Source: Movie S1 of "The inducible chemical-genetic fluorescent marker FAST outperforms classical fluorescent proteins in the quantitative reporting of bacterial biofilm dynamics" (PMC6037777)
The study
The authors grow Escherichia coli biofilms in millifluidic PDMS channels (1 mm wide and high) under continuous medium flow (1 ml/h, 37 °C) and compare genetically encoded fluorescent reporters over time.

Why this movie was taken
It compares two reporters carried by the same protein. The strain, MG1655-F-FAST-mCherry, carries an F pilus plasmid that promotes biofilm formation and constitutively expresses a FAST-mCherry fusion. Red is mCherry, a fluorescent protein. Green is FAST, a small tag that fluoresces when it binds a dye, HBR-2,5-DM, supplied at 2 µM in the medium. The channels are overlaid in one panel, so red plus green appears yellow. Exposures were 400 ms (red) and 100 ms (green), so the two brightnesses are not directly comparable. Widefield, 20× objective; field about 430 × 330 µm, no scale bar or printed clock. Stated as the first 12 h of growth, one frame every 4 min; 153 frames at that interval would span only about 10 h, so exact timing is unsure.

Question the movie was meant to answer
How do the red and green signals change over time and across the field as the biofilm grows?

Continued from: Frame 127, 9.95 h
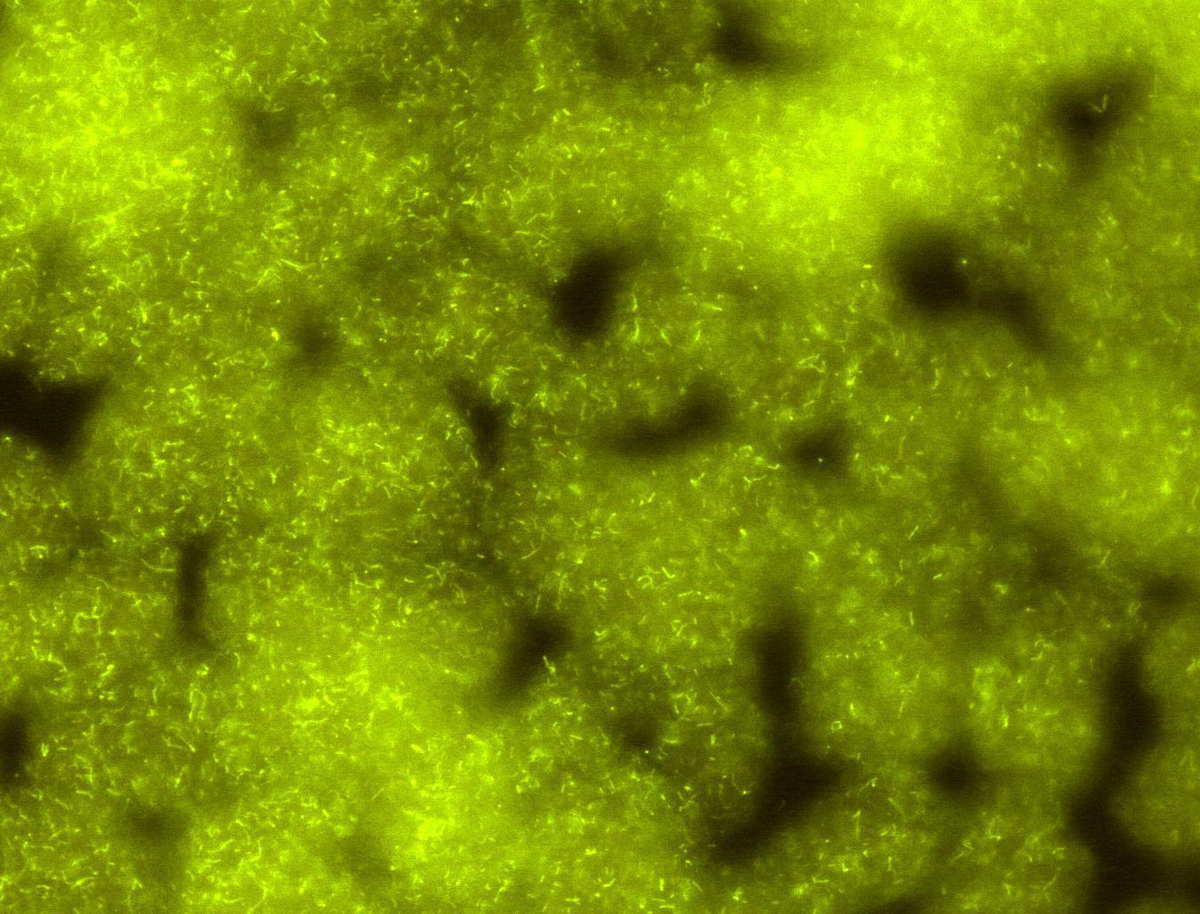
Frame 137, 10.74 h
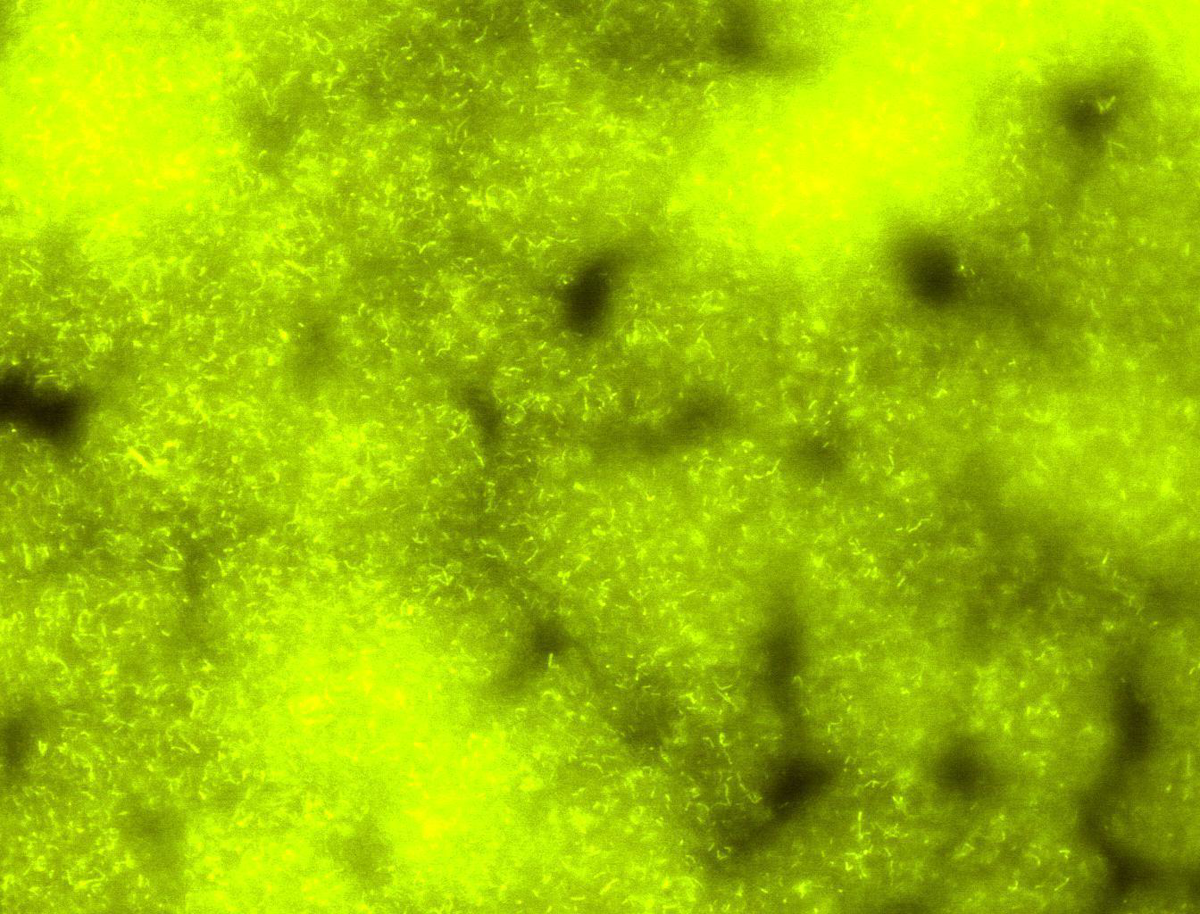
The biofilm is now thickening over its whole area while its last gaps close. FAST reaches the display limit over the three thick clusters at about 10.3-10.5 h, so their growth can no longer be read there. Where FAST is still readable, thinner biofilm gains about as fast, and the closing gaps gain fastest. The mCherry channel, not yet clipped, also rises at similar rates over thick and thin areas. Cells are therefore probably being added across the field, not only over the thick clusters, although more fusion or bound dye per cell could contribute.

Some bright cells and short chains near the wall keep their positions, but over the whole interval most of the fine pattern changes. The wall layer is thus packed but still turning over, or is increasingly veiled by cells added above it, nearer the flowing medium.

The remaining gaps narrow or grow hazy: the slit on the left nearly disappears, and the side arm of the pit beside the upper-right cluster fills. The long pocket below centre brightens in place more than its edges close, so out-of-focus light from cells overhead may be covering it rather than cells filling it.

Over the thick clusters the shift toward mCherry cannot be read as mCherry catching up, because FAST is clipped: added biomass, mature mCherry and FAST spillover remain inseparable.

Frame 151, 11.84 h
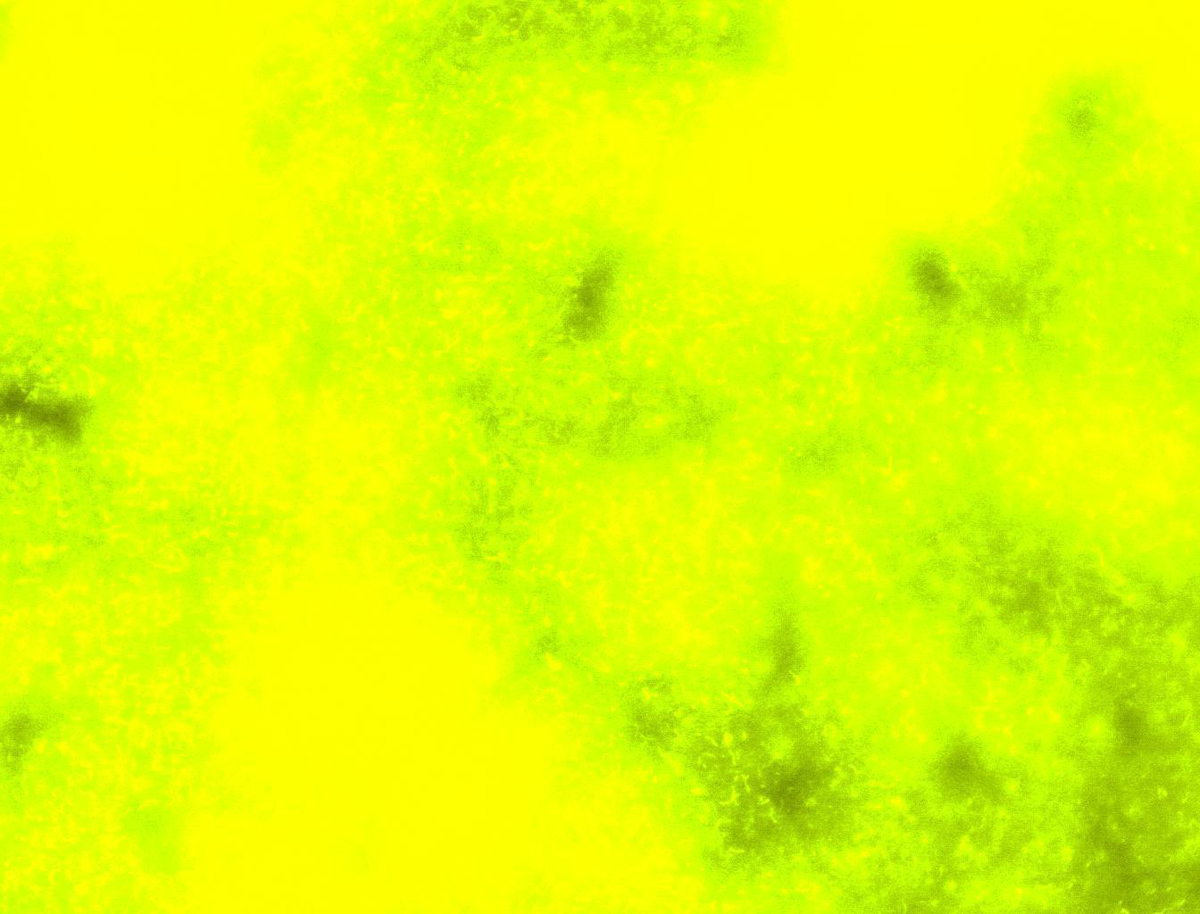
The biofilm keeps thickening, and its cells now send so much light from above the wall that both reporters flood the view. FAST is clipped over most of the field by the end. Where the signals can still be read, the biofilm brightens at a fairly steady pace, without a sudden acceleration. The mCherry channel reaches its display limit first over the three thick clusters, at about 11.2-11.6 h, and nears it in the right-hand cluster at the end; thinner biofilm toward the lower right lags in level but still gains. This order fits summed light from more cell layers, although rising fusion or bound dye per cell may contribute.

The pits, including the two beside the upper-right cluster, brighten faster than the biofilm around them, yet mostly in place while their cores shrink only modestly. Overlying or neighbouring cells therefore probably veil them, and colonisation of the pits cannot be confirmed. The same haze hides most individual wall cells.

The mCherry channel's strength over the thickest clusters, where oxygen might be scarcest, shows that low oxygen does not abolish this signal. It does not show restored maturation: better-oxygenated upper cells, older mCherry or FAST spillover could supply it. With FAST clipped, the shift toward mCherry no longer reports the reporters' true ratio.

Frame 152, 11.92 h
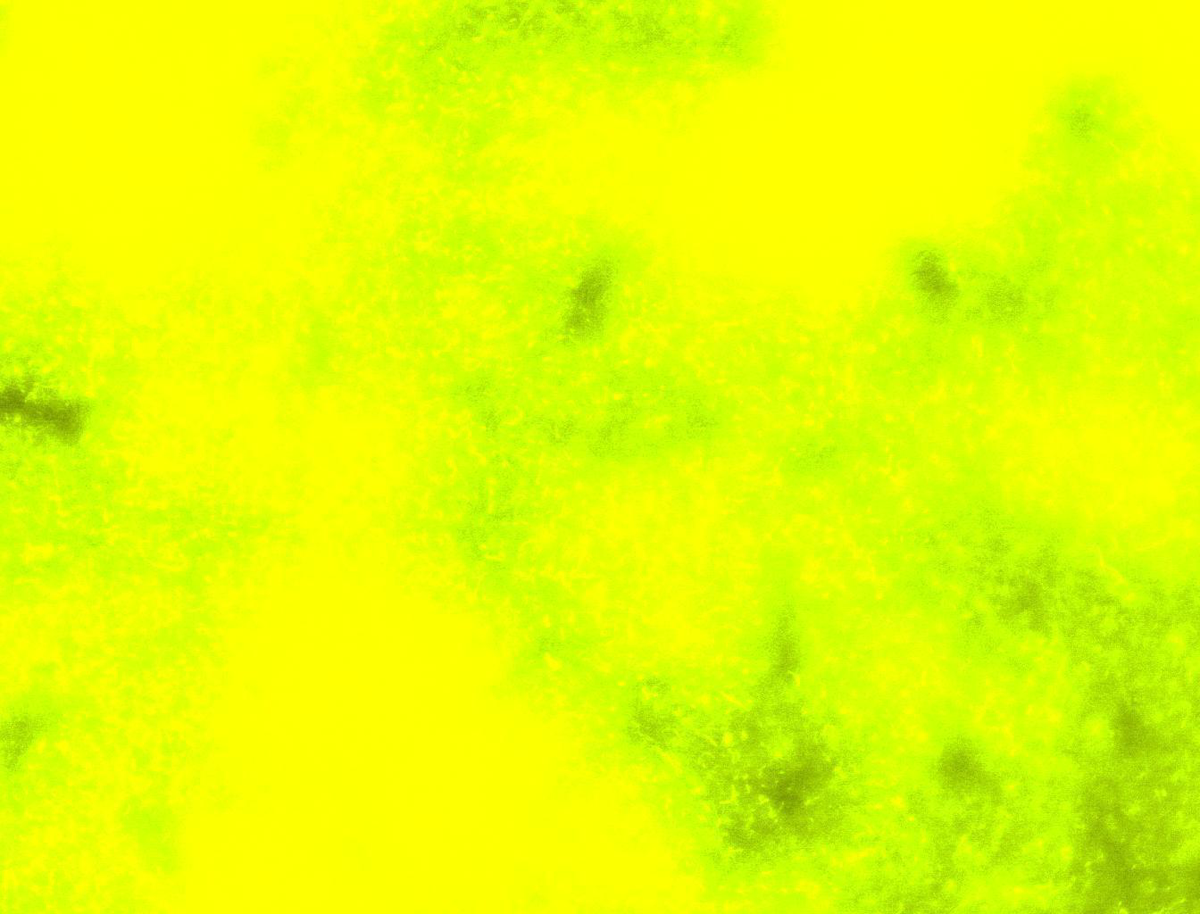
The biofilm changes little over these last few minutes, an interval shorter than even a fast *E. coli* division. The thinner biofilm toward the lower right brightens slightly in both reporters, and the mCherry channel also rises a little between the thick clusters, where FAST is already clipped. One such step is small, but it continues the preceding trend and fits further thickening, fusion accumulation or dye binding.

Wall cells hold their places: the thin diagonal strand beside the right-hand cluster and most bright cells around the lower pit keep their positions, as expected for packed or attached cells. The pits persist with nearly the same outlines and slightly paler cores, so they are probably being veiled by light from surrounding biomass rather than filled.

With both channels clipped over the thick clusters, the uniform overlay there no longer reports either reporter's amount. The informative divergence remains the earlier one, when mCherry faded as FAST rose; its cause is still not settled here.

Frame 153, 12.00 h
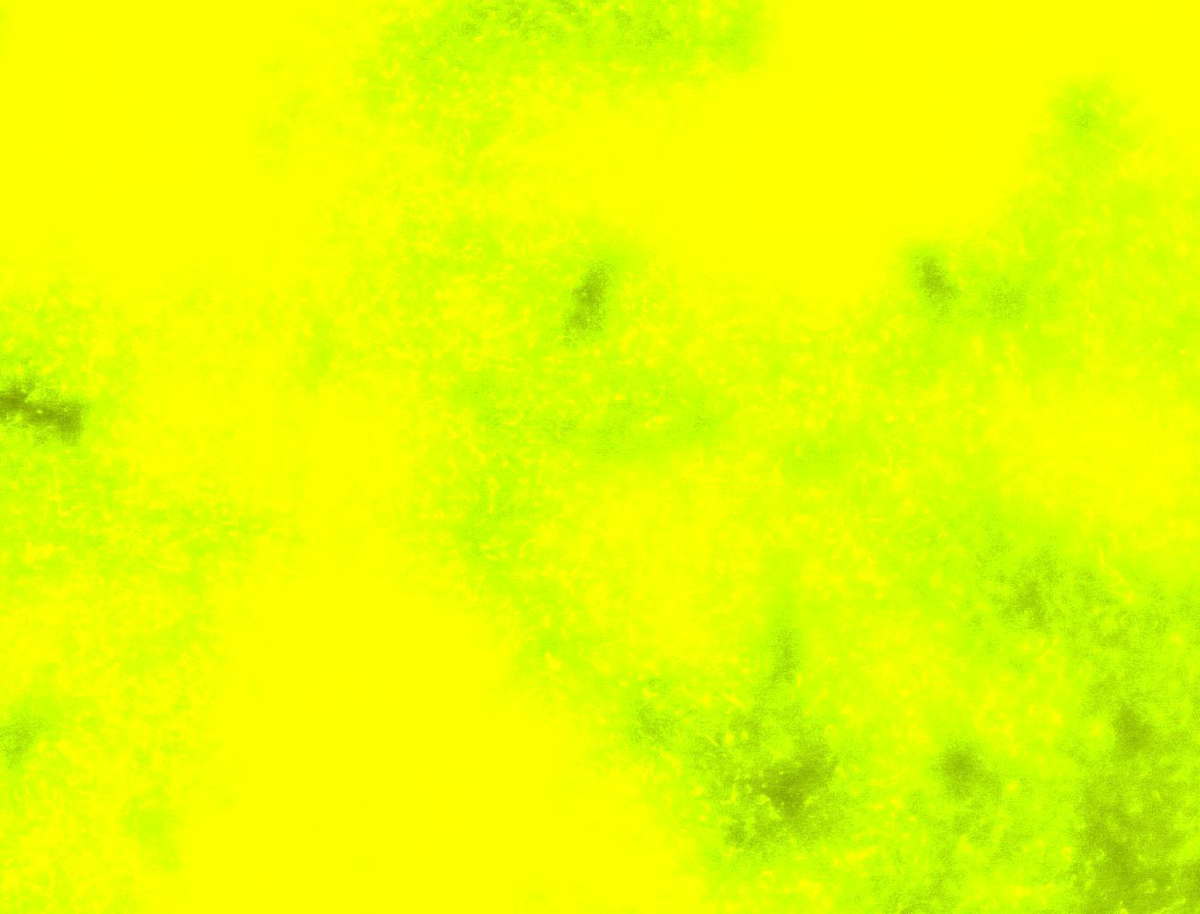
The biofilm does not visibly reorganise in this last step of about five minutes, which is too short for most cells to divide. The thin strand beside the right-hand cluster and the bright cells around the lower pit stay in place, as expected for packed or attached cells. The pits keep their outlines, so medium may still reach them, though flow itself is not visible. Any brightening in the thinner lower-right biofilm or around the right-hand cluster is slight, compatible with continued thickening but too small to establish it alone.

The movie ends with both reporters bright over the same biomass, but this convergence does not show that they now report equally: both are clipped over the thick clusters, and FAST spillover may add to the red-channel signal. The early hours, when mCherry faded while FAST appeared in the same clusters, remain more informative. Slower oxygen-dependent maturation probably contributed, but dilution, bleaching and delayed dye loading remain possible.

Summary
*E. coli* cells carrying F pili grow from scattered microcolonies into a thick, nearly continuous biofilm. Clusters expand and merge from the start; most gaps close between about 7.5 and 10.7 h, and thickening then probably dominates across the whole field. Every cell makes FAST and mCherry as one fusion, but mCherry needs oxygen to mature, whereas FAST needs bound dye.

At 0 h only mCherry is detectable. It keeps pace with biomass until about 1.5 h, then fades within clusters until about 4.6-5.5 h. Its sum over the field stays nearly flat from 2.4 to 4.3 h while biomass spreads, as expected for dilution with little newly matured protein. FAST is barely detectable from about 3 h, plain by 3.5-3.8 h in large and small clusters alike, and then climbs smoothly, overtaking the displayed mCherry signal at around 8 h. The mCherry channel itself rises from about 5-5.5 h onward. By 12 h FAST is clipped over most of the field and mCherry over about a third. Slower maturation as oxygen falls probably contributes to the early mCherry fade; growth dilution, bleaching and delayed dye loading remain possible. These times carry the background's timing uncertainty.

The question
The movie answers the question clearly for the pattern, but only partly for its cause. mCherry starts visible, fades within clusters over roughly 1.5-5 h, then its channel rises for the rest of the movie; FAST starts undetectable and rises continuously after onset (compare 0, 4.5 and 9 h). Across the field, both the fading and FAST onset occur in large and small clusters, while later brightness is greatest over thick clusters (10.74 h). By 12 h clipping hides the true ratio. From about 7.5 h the mCherry channel is nearly a scaled copy of the FAST pattern, so FAST spillover cannot be separated from added mCherry, and unequal exposures prevent a direct brightness comparison. FAST misses cells that are plainly there in the first hours, and between 3.5 and 6 h it rises much faster than covered area. It marks the biomass well from mid-movie, but its brightness is not shown to be proportional to cell number.

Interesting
1. Individual cells or short chains become much brighter in FAST than their neighbours from about 3.5 h, while a few strands stay bright in mCherry with little FAST. They may differ in fusion, dye access or protein age, or be filamentous; focus could contribute. The unevenness is fairly certain, its cause is not. Confocal imaging with a membrane stain, plus a dyed strain lacking FAST, would test this.

2. mCherry dims even in small, isolated clusters, so oxygen loss confined to thick interiors cannot be the sole cause, and the fade ends by about 5.5 h although biomass keeps growing. A channel-wide fall in oxygen with growth dilution could explain the fade; slower growth, new layers or FAST spillover could explain its end. I am confident of the dimming and of its end. An oxygen sensor, a dye-free control and reduced illumination would separate these.

3. A few pits persist to 12 h while most gaps close, notably at the left edge and beside the upper-right cluster. They may be medium-carrying channels kept open by flow or by poor adhesion, or simply the last to fill. Persistence is clear, function is a guess. Tracer beads, confocal stacks and a strain without F pili would test it.

